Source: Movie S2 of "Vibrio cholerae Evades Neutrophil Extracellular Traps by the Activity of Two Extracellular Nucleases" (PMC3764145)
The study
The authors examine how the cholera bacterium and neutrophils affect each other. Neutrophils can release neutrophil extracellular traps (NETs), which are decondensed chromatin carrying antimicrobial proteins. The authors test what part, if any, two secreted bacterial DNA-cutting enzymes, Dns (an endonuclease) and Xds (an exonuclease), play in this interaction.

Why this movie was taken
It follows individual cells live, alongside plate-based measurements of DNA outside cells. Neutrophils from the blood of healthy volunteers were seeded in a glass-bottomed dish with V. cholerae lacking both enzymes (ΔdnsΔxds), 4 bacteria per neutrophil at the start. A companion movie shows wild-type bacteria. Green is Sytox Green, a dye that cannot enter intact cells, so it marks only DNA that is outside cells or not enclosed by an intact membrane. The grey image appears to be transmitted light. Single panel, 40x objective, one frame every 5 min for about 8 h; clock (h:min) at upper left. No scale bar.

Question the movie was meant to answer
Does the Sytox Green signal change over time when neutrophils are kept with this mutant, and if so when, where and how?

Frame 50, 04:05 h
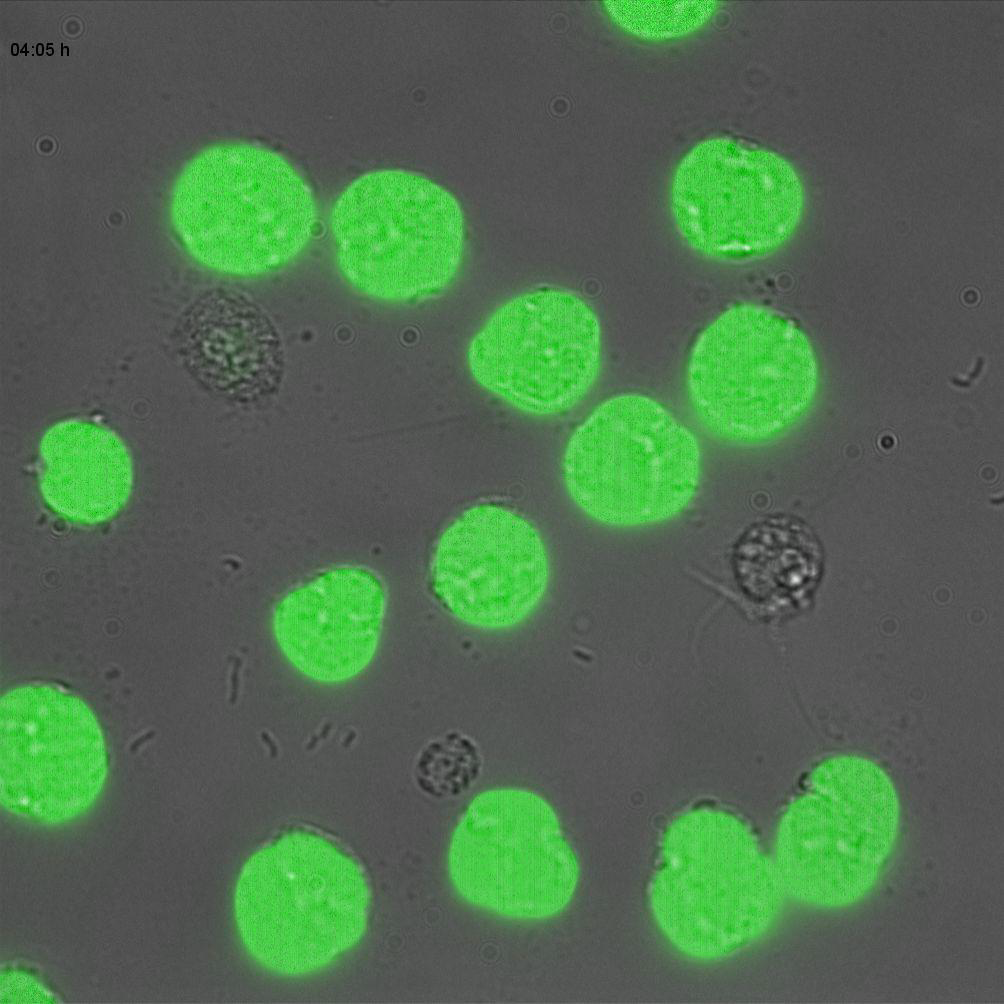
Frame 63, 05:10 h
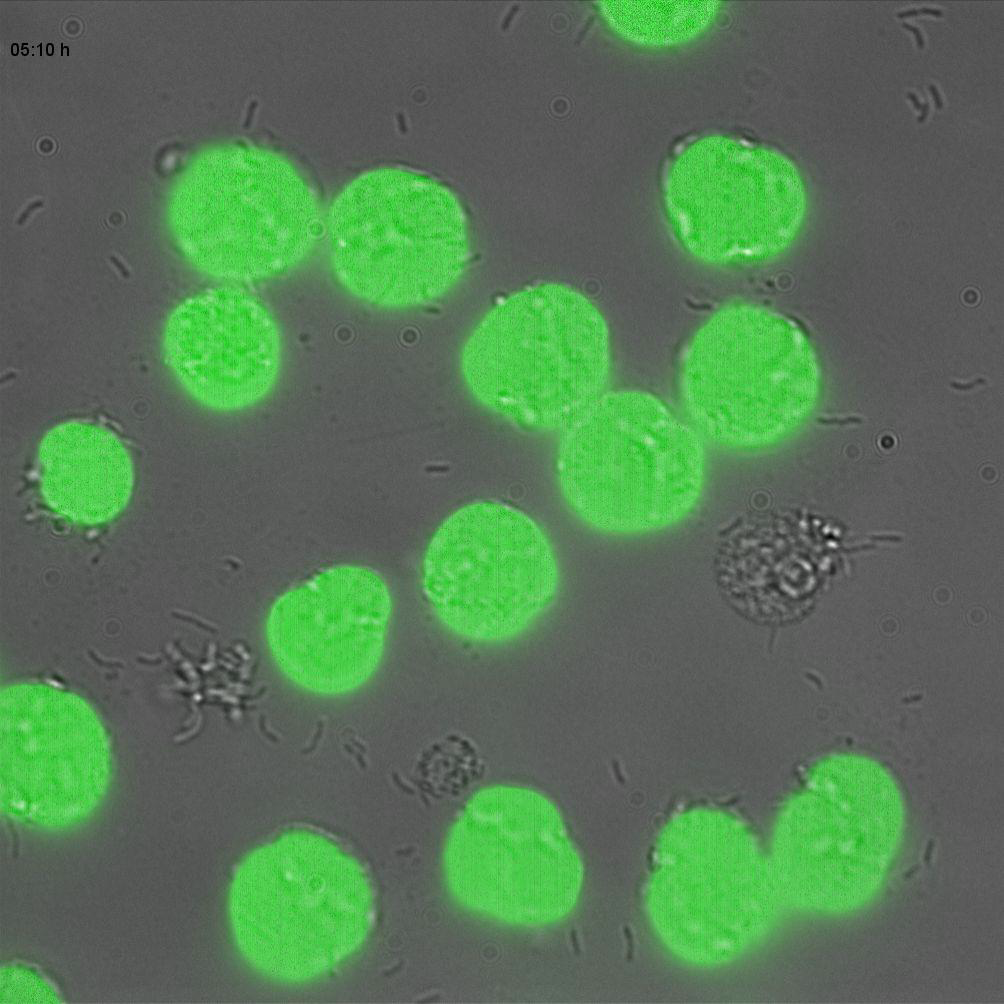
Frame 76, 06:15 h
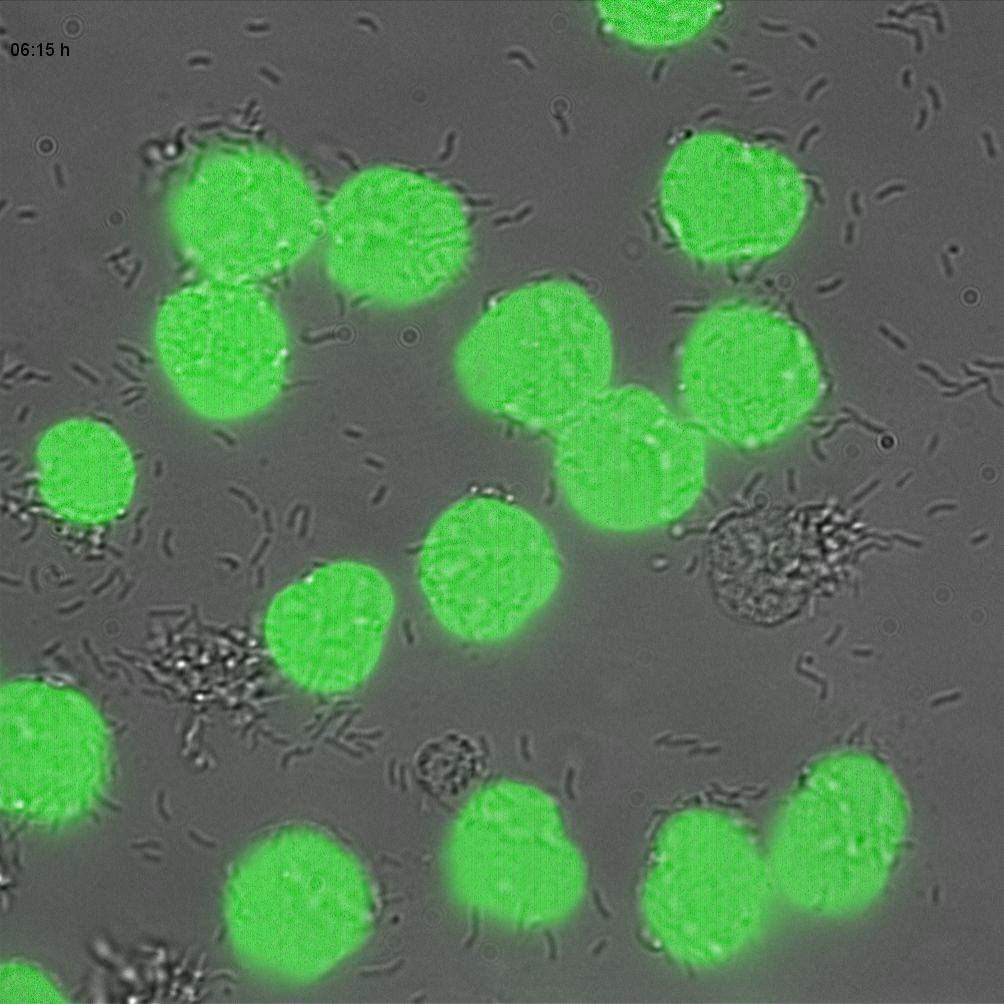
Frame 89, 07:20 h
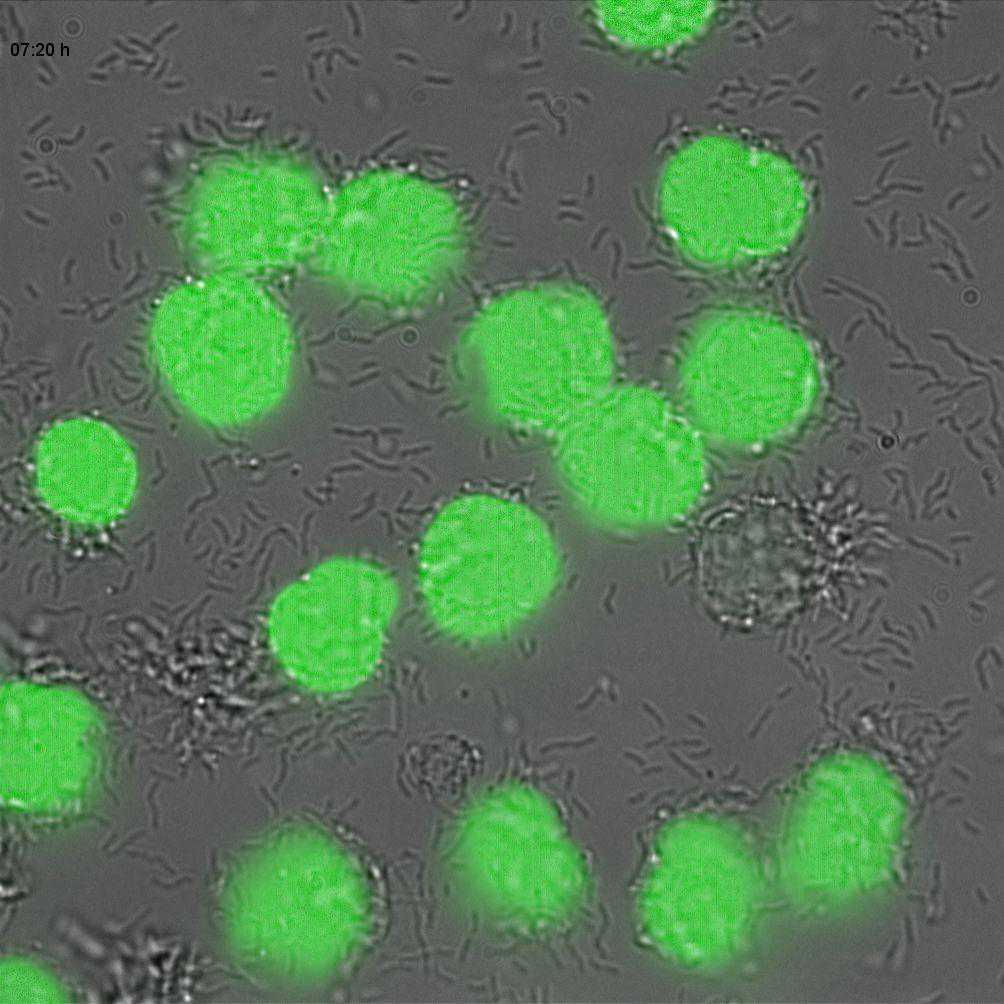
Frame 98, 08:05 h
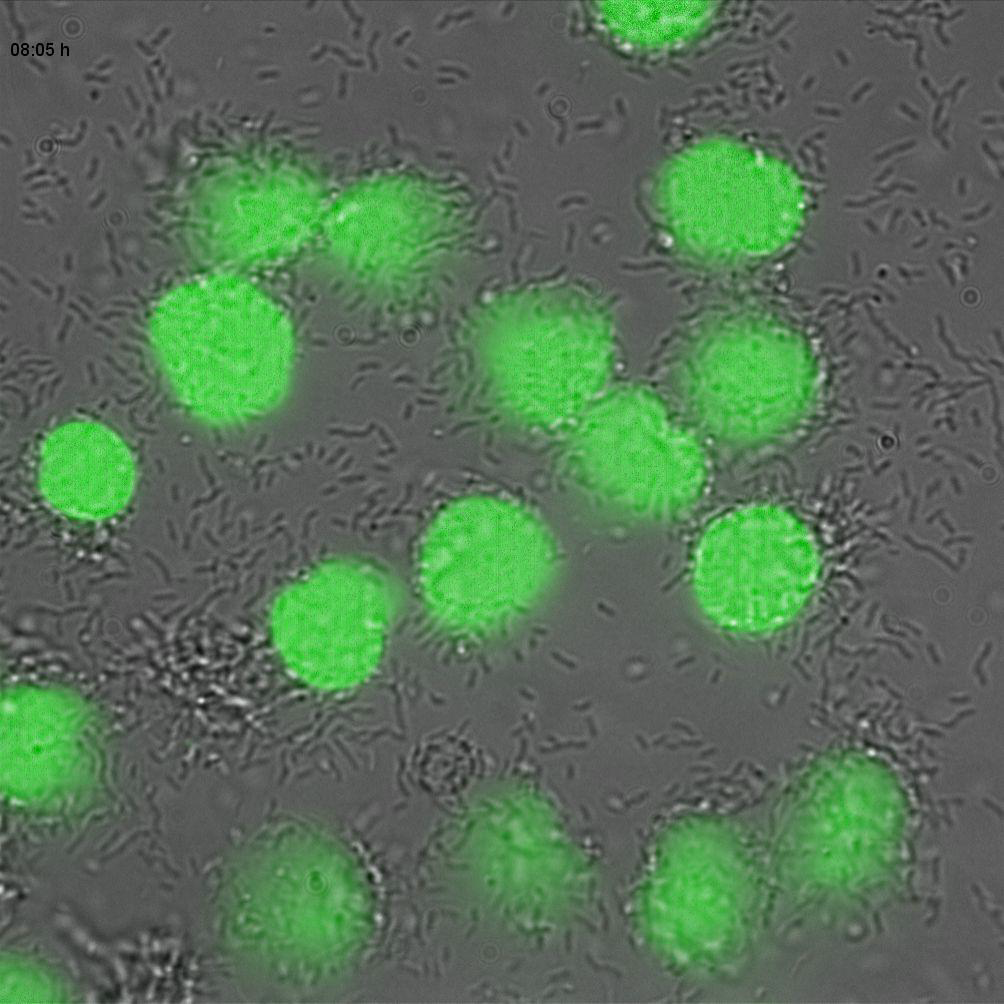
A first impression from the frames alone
Exposed DNA is lost from one side of a body while another edge stays sharp. Frames: the upper central body softens at its left and lower-left edge from about 06:25-06:40, while its opposite edge stays crisp. By 08:05 much of that side is diffuse. The touching body below it also blurs at its lower-left while its right edge stays defined. Even bleaching or purely internal decondensation would not predict one-sided loss. Inference: the boundary may have opened locally, letting chromatin spread out, or rods may be lifting or degrading one edge. This happens although Dns and Xds are absent, so another route of DNA loss or release may exist.

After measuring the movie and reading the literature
DNA clouds blur on one side; cause unproven
Late in the movie 6 of 14 measured DNA bodies left by dead neutrophils fade at one side while another side stays sharp, but a clipped display and changing focus mean this movie cannot show whether DNA is lost, pushed aside or only out of focus.

The test that would decide the matter, an unclipped z-stack with a bacteria-free control, does not exist. What follows is what the pixels allow.

Dead neutrophils in this dish leave round, Sytox-bright chromatin bodies. Between 05:25 and 07:35, 10 of 14 measurable bodies soften somewhere and 6 of 14 do so on one side while another side stays sharp. The two central bodies and the upper-left pair are good examples. By 08:05 most softened bodies are soft all round, and only 3 remain one-sided.

Is DNA being lost without Dns and Xds? The movie cannot say. Every interior is at the display ceiling, so only rims report a change. South edges are optically wider in both movies before any softening. Focus jumps occur at frames 78-79 and 93-97, the first together with the upper central body's sudden notch.

Evidence on focus is mixed. In 35 of 59 softened sectors the faint edge holds or moves outward, as blur or spreading would give; in 24 it retreats. At frame 95, when bacteria on the glass blur, 20 of 59 softened sectors in 7 bodies partly recover, but 28 shrink, including the two central edges. Bodies therefore seem to lie at different heights, but focus does not account for every edge.

The wild-type movie cuts both ways. One-sided softening occurs there as well, in 6 of 16 bodies at frame 82, and half-dimmed bodies keep the same faint footprint as in the mutant (1.00 against 0.98), so early digestion would look like this. Yet 12 of 16 wild-type bodies end at 0.14 or less of their footprint, while all 14 mutant bodies keep at least 0.83. The paper's plate assays with the mutant rise or hold to 14 h. Both argue against extensive digestion, not against slow or local loss.

One body shows two in-focus rods at its margin just before its notch opens. That suggests wedging, but it is a single event, and rod texture elsewhere goes with less softening.

The paper calls the signal stable and prints the blurred bodies in Fig. 3B without comment. One-point rupture is known at NET release, and host nucleases can degrade NETs for a bacterium without its own.

My reading: one-sided softening is seen; its cause is untested. Focus and display effects on lifted or tilted bodies are most likely (about 45%), with local displacement and slow digestion about 20% each.

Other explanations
(a) Local displacement or thinning of chromatin by rods at one edge, 20%. For: in 1 body (upper central) two in-focus rods lie at the margin at frame 78, just before the notch opens. Against: one event, coincident with a focus jump; across 95 sectors rod texture goes with less softening (Spearman -0.31; focus-dependent). Not testable here: motion of rods between 5-min frames.

(b) Digestion by another nuclease (bacterial or neutrophil), 20%. For: early stages match wild-type digestion in footprint and one-sidedness; left upper-left body retreats at all levels (25-level 86 to 64). Against: fall from bright fraction below 0.6 to below 0.1 takes 10-40 min in 14 wild-type bodies, but 50-80 min in the 4 mutant bodies that reach it, and 10 of 14 never do (late mutant values are focus-affected). Plate signal with the mutant rises or holds to 14 h while added DNase I lowers it. Serum nuclease is less likely: cells were resuspended in RPMI with Hepes, no serum listed, unless otherwise stated.

(c) Boundary opening with chromatin spilling out, 8%. For: one-point rupture is known in NETosis. Against: signal outside the upper central soft side does not rise (16.3, 16.4, 12.4 at frames 66, 88, 98).

(d) Bleaching alone, 2%: does not explain opposite changes at frame 95. The rest is unassigned.

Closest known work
Nearest: PMC3764145 (source, opened). Same movie and same blurred bodies in Fig. 3B; text says stable. Left as new: only the measured one-sidedness, with no cause attached.
PMC6138659 (opened, passages): isotropic chromatin swelling, then rupture at a point related to nucleus position. Same: one-sidedness. Differs: at NET release, PMA, not hours later.
PMC5529471 (opened, passages): NET area grows by diffusion in Sytox imaging; no one-sided edge in the passages read.
PMC6746945 (opened, passages): Xds biochemistry; no third NET-degrading nuclease in the passages read.
PMC6736959 (opened, passages): a bacterium without its own NET nuclease whose NETs are degraded by host nucleases; precedent for rival (b), in pigs, not V. cholerae.

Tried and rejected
Total green as a DNA measure: clipped. Faint footprint as proof of conserved DNA: withdrawn, because wild-type bodies keep it too until late. An earlier draft counted 13 of 16 wild-type bodies near zero; the recount is 12 of 16. One shared tilt direction: directions differ, apart from an optical south bias. Rod crowding as predictor: opposite sign. First edge-width method: unreliable at touching sides and after dimming, replaced by contours. Searches for mechanical NET disruption or one-sided dissolution found no matching report.

